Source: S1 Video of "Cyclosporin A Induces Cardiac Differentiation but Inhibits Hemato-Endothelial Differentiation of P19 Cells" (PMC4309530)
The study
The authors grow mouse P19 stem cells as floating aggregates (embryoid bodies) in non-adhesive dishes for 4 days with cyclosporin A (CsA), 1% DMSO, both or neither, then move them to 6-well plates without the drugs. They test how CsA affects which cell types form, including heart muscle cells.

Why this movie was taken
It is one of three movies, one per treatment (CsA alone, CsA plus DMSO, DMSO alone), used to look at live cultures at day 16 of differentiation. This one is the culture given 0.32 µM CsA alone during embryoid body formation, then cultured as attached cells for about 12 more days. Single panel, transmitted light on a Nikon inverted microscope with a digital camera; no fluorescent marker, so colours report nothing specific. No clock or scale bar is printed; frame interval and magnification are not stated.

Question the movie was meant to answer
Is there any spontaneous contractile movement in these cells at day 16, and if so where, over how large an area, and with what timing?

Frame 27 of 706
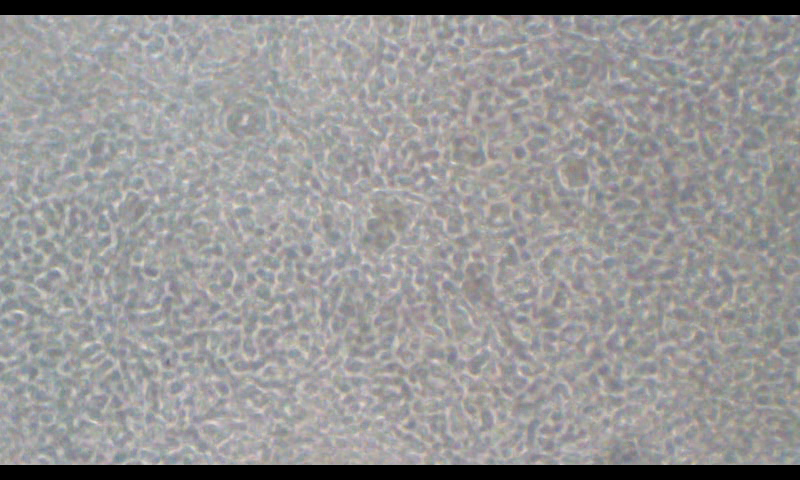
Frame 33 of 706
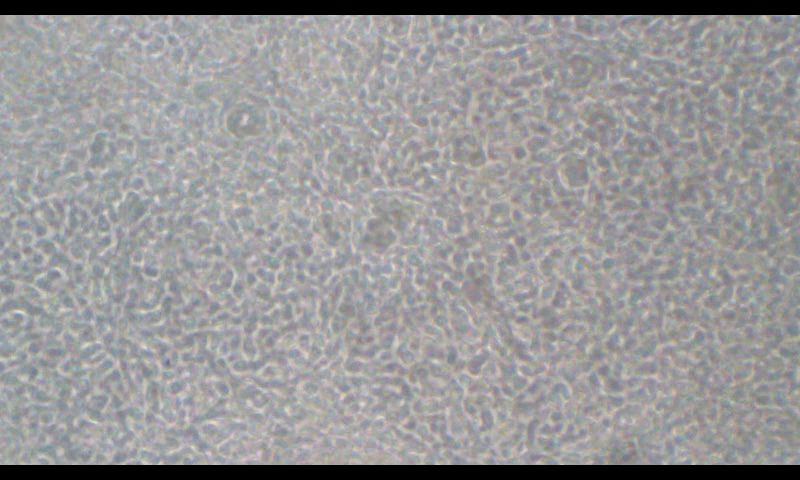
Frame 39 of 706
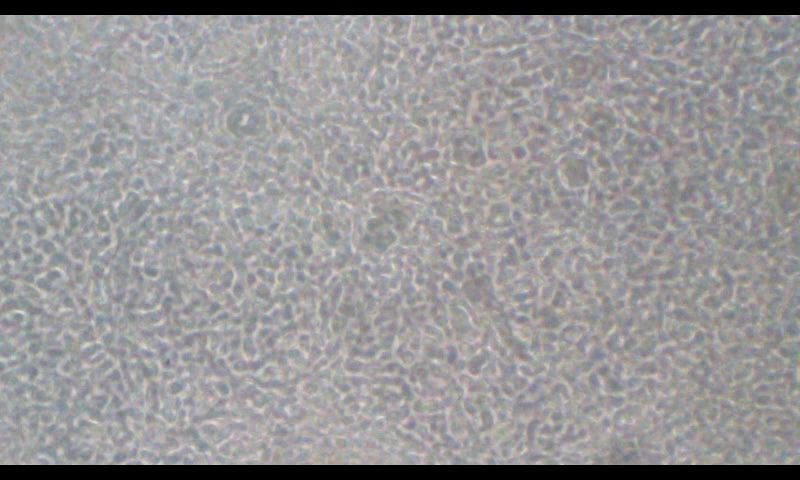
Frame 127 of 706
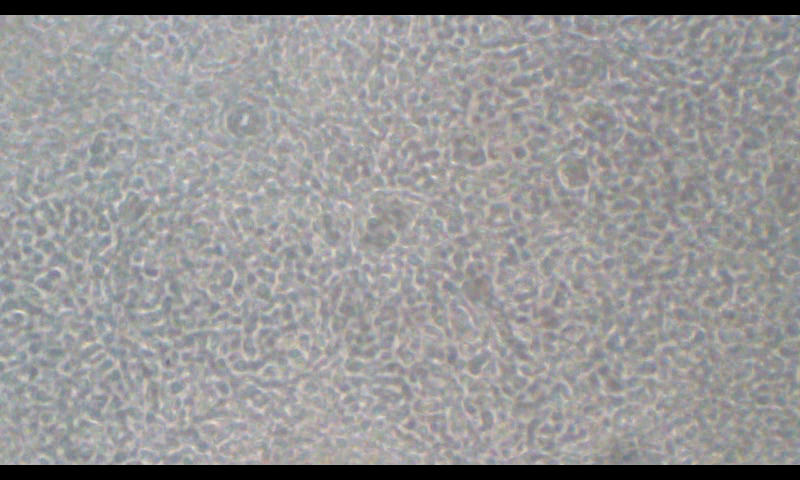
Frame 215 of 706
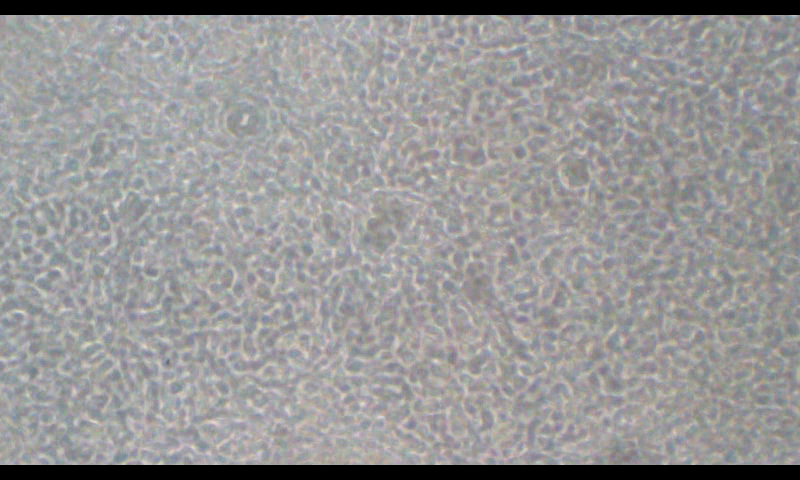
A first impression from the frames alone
Spontaneously contractile groups formed after CsA without DMSO, but only as two small isolated foci. The notes record about 32 inward pulls at the upper cluster and about 11 at the lower, each recoiling to the same resting place, while the rest of the sheet is still. DMSO is the usual inducer of mesoderm and heart muscle in P19 aggregates, so contractile cells about 12 days after CsA alone need explaining. Inference: early CsA may have let a few cells enter a muscle fate without recruiting the surrounding sheet. Alternatively, aggregation and serum alone produce rare foci. One field with no untreated control cannot separate these.

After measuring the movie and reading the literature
Small beating heart-muscle patches after cyclosporin alone
In mouse stem cells given cyclosporin A alone, two small patches in an almost still cell layer clearly beat by themselves and a third spot may twitch a few times, and the paper itself reports such small beating heart-muscle clusters.

Three tests this finding needs cannot be run here: there is no untreated movie, the filmed spots were not stained, and each treatment has one chosen field. One measurement also narrows the claim. A search of the whole field found, besides the two named foci, a third tiny spot that twitched 3 times at the strict threshold and 6 at a looser one. It is probable, not shown. 'Two clear foci' stands; 'only two' does not quite.

The two foci are real. I measured local displacement against a sliding reference, so that slow drift of about 1 px could not pass for movement. Both sites pull inward and recoil to baseline, 31 and 11 times at 4 MAD, against about 32 and 11 in the reader's notes. In 52 of 52 quiet boxes nothing crossed the strict threshold. Peak movement is about one pixel. The foci cover 1 to 6% of the field depending on the threshold. The upper site is active from frame 11 to 705, the lower only from 201 to 627, with no timing relation detected in 11 lower beats.

The same measurement finds beating in 2 of 2 companion movies over far larger areas: 3,476 of 4,794 tiles with CsA plus DMSO and 2,334 with DMSO, against 147 here. That order agrees with the paper's cardiac marker levels, though magnification is not stated.

The best reading is a weak heart-muscle inducer, and the paper says so. It states that small beating clusters were mainly found with CsA alone, citing this movie. It reports 11 of 18 CsA wells beating at day 16 and none in control wells, so the reader's doubt about aggregation and serum alone was tested by the authors and is not favoured. Patches after CsA stain for alpha-actinin, alpha-MHC and cardiac troponin T, in other cultures at day 10. The CsA vehicle control is ethanol, so hidden DMSO is unlikely. Niclosamide, a Wnt inhibitor, partly lowers the alpha-MHC response. The authors speculate that efficiency is low for lack of BMP/Smad signalling. The movie tests no mechanism.

The nearest other paper I opened found more beating colonies with CsA given at the mesoderm stage in human iPSCs. The focus timing is the only part I did not find in the paper, and it is ordinary: two sites in the CsA plus DMSO movie are also unlocked, while two in the DMSO movie are locked.

Verdict: two foci confirmed, 'only two' narrowed, cardiac interpretation supported, already in the source paper. Whether the still cells are non-muscle or quiet muscle remains untested.

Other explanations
1. Rare spontaneous foci from aggregation and serum alone, no CsA effect (about 4%): for, no untreated movie, baseline cardiac mRNA in untreated cells; against, no beating in control wells and no alpha-MHC protein there.
2. Skeletal or smooth muscle (about 2%): for, these sites were not stained; against, cTnT and alpha-MHC present and smooth muscle markers unchanged in sister cultures.
3. Hidden DMSO as CsA solvent (<1%): against, the time-matched CsA vehicle control is 0.004% ethanol.
4. Stage shake, focus or compression artefact (<1%): against, two compact convergent sites with different timing, and 52 of 52 quiet boxes without events.

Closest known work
PMC4309530 (source, opened in passages and figures): same result, with well counts and an untreated group; lacks per-focus beat timing.
PMC3043062 (opened in passages), nearest other paper: CsA at the mesoderm stage raises the share of beating colonies about 4.3-fold in human iPSCs, and enhances cardiomyocyte formation from mouse iPSC-derived Flk1+ cells; differs because CsA had no effect on undifferentiated human iPSCs.
PMC7096375, PMC10717480, PMC4409033 (not opened; openings seen): beating P19-derived cells by other protocols.
Left as new: only the per-focus timing in one movie, which is ordinary.

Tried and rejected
Plain intensity SD map: missed the foci, bright specks dominate. First all-movies run gave no output, rerun per movie. Lag-1 autocorrelation map: did not isolate the foci. Coupling between the foci: none found by cross-correlation, phase or circular shift. Third spot: timing against the two foci shows no fixed lag; kept as probable only. Beats per minute and micrometres: not attempted, no clock or scale.

